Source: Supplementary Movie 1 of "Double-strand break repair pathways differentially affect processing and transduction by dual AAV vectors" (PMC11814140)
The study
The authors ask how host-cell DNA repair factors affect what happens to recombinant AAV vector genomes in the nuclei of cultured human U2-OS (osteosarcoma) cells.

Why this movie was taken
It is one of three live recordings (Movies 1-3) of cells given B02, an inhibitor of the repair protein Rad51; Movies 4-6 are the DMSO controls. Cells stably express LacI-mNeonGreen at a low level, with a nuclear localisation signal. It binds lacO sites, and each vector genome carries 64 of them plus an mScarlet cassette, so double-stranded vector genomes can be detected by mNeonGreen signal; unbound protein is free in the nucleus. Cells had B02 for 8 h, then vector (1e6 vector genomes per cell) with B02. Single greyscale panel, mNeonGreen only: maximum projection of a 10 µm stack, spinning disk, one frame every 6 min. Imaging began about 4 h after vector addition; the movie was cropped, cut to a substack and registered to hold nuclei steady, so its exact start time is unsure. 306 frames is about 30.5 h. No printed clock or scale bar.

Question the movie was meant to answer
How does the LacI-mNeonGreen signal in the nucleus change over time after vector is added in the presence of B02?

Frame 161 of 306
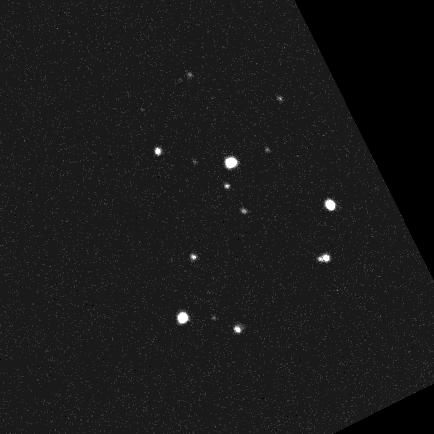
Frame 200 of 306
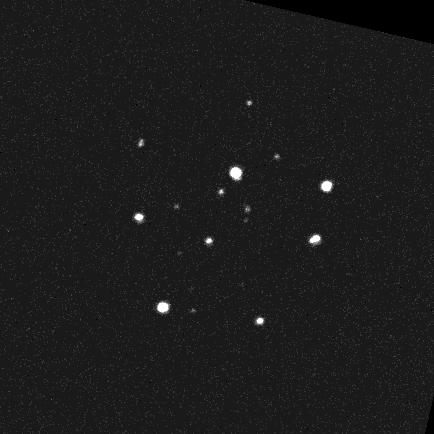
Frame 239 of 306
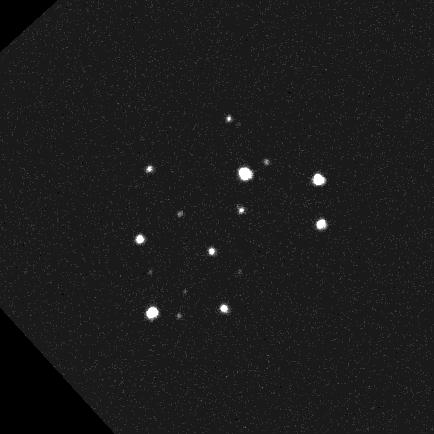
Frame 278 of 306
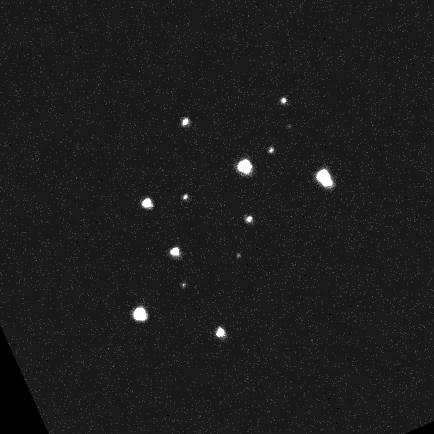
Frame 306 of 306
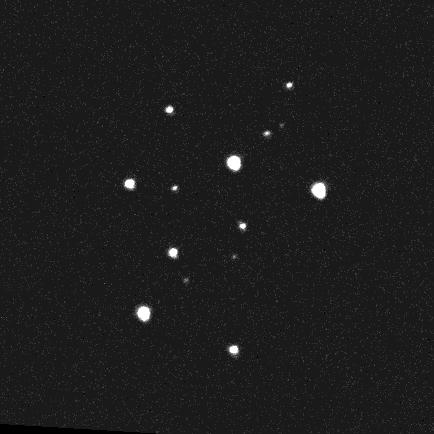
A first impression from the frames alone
The upper body's vector foci swing as a group about the central focus by roughly 50° and then swing most of the way back, out of step with the rest of the nucleus. Seen: with the central focus as pivot, the far-edge, left-edge and top foci of the upper body turn anticlockwise from about frame 161 to 227-239, then turn back by frame 306, while the triangle of the three main foci changes much less. This relative motion does not depend on registration, because angles between foci within one frame change and then largely return. During the return the registration turns the field by a similar amount in the same sense, so in camera coordinates the upper body may have stayed nearly still while the rest turned. Inference: the three bodies are not one rigid unit. They could be lobes joined by a flexible hinge, or separate nuclei of a multinucleate cell turning at different rates. This weakens the notes' reading that shared rotation favours one nucleus. Vector foci act here as accidental markers of intranuclear mechanics after the outline has become invisible.

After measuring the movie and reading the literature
One part of a lobed nucleus lags behind
In one cell, glowing vector spots in the upper bulge of a three-bulged nucleus (or tight cluster of nuclei) turned together by about 40-47 degrees relative to the rest over about 6 hours and then mostly turned back, so in this cell the bulges did not move as one solid piece.

The cell in Movie 1 has a nucleus of three bulges, or several nuclei pressed together. After about frame 126 the outline fades and only the LacI-marked vector foci remain. The reader saw the foci of the upper bulge turn as a group and come back.

In this one cell they do. I fitted a rotation to the upper foci and to the triangle of the three largest foci. The difference rises to 29 degrees at frame 201 and 47 at frame 221, then falls to 13 at frame 271 and stands at 19 at frame 306. Without the pivot the upper group still reaches 39 degrees. All six angles among the upper foci and pivot rise and fall together. Rigid registration cannot create this.

Padding edges recover the rotation in the dish. By frame 239 the triangle had turned about 108 degrees clockwise and the upper group only about 67. The upper group then caught up while the triangle reversed slightly, and later both turned back together. The swing is a lag and catch-up.

Tilt of one rigid body explains at most 12 of 43 degrees, although rolling of the upper bulge alone may contribute.

How unusual is it? In matched 60-frame tests the checked Movie 1 tracks give up to 42-50 degrees. The largest values elsewhere are 26 in Movie 2, 28 in Movie 3 and 37 in Movie 6; Movies 4 and 5 are hardly testable. The value of 37, in an oval control nucleus, is a warning: sizeable relative motion is not confined to lobed or drug-treated cells. The automatic tracker, losing some upper foci, also found less in Movie 1 itself, 28-35 degrees.

What the bulges are could not be tested, since there is no envelope marker. Free LacI is continuous across the neck, a focus from the middle body ends at the neck focus, and the middle foci turn by an intermediate 17 degrees. These lean towards lobes of one deformable nucleus, but projection could imitate them. I put lobes at 55 percent and separate nuclei at 30. The reader's claim of non-rigid bodies stands for this cell; hinge against multinucleate remains open, and the driver is untested.

The paper uses these movies only for focus fusion. Persistent rotation of whole nuclei is known, for example in Caco-2 cells at about 50 degrees per hour (PMC12387757). Relative turning of parts was not found in eight shallow searches. This is a single-cell case of modest interest.

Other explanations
1. Separate packed nuclei of one multinucleate cell turning at different rates: ~30%. For: deep clefts, coherent group turning. Against: no clear gap at the neck, apparent merging there, intermediate middle group. Not decided.
2. Rolling or tilt of the upper lobe alone, adding to the angle: ~15% as a main contributor. For: a 3D fit to upper foci lowers rms from 8.4 to 3.9 px with extra parameters; changing spacings. It still means non-rigid bodies.
3. Foci drifting independently or chromatin flow imitating rotation: ~8%. For: controls reach 26-37 deg at best. Against: six pair angles rise and reverse together; no control split reaches 40 deg (0 of 466 splits in Movies 2, 3, 4 and 6, unfiltered).
4. Tilt of the whole assembly: <5%; at most 12 of 43 deg.
5. Registration or tracking error: ~2%. Rigid registration cannot change angles within a frame; labels checked.

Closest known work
Nearest, opened by keyword passages: PMC12387757. Isolated Caco-2 nuclei rotate clockwise at about 50 deg/h for more than 8 h with the cytoplasm, driven by actin and myosin II; it cites nuclear rotation in other cells. Same: nuclei of cultured cells turn persistently, tracked by nuclear landmarks. Different: always one direction, nucleus followed as one body. What is left as new: one U2-OS assembly whose upper part lagged the rest by 40-47 deg and mostly recovered, and whose turning later reversed.
Abstract openings only, not opened: PMC3972233 (oscillatory nuclear movement in glioma cells; translation, not lobe turning); PMC5527285 (actomyosin deforms cancer nuclei; no lobe tracking); PMC10022681 (locus tracking and coherent chromatin motion; chromatin scale).
PMC11814140 (source, opened in passages): same movies, motion not reported.
Eight keyword searches found no report of lobes of one interphase nucleus, or nuclei of one cultured cell, turning relative to each other; these were shallow.

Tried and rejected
Automatic linking switched labels at saturated foci; replaced by seeded tracking, where L failed and was redone. Rigid 3D fits without depth limit needed up to 705 px of depth. The best-of-many split test lost the upper foci and was replaced by window tests; the automatic version gave only 28-35 deg in the main movie with the filter, 55 without. Padding-angle unwrapping failed once, redone in a check. Nucleolar segmentation was unstable after frame 111. Lower pair L-Z could not be followed past 225.

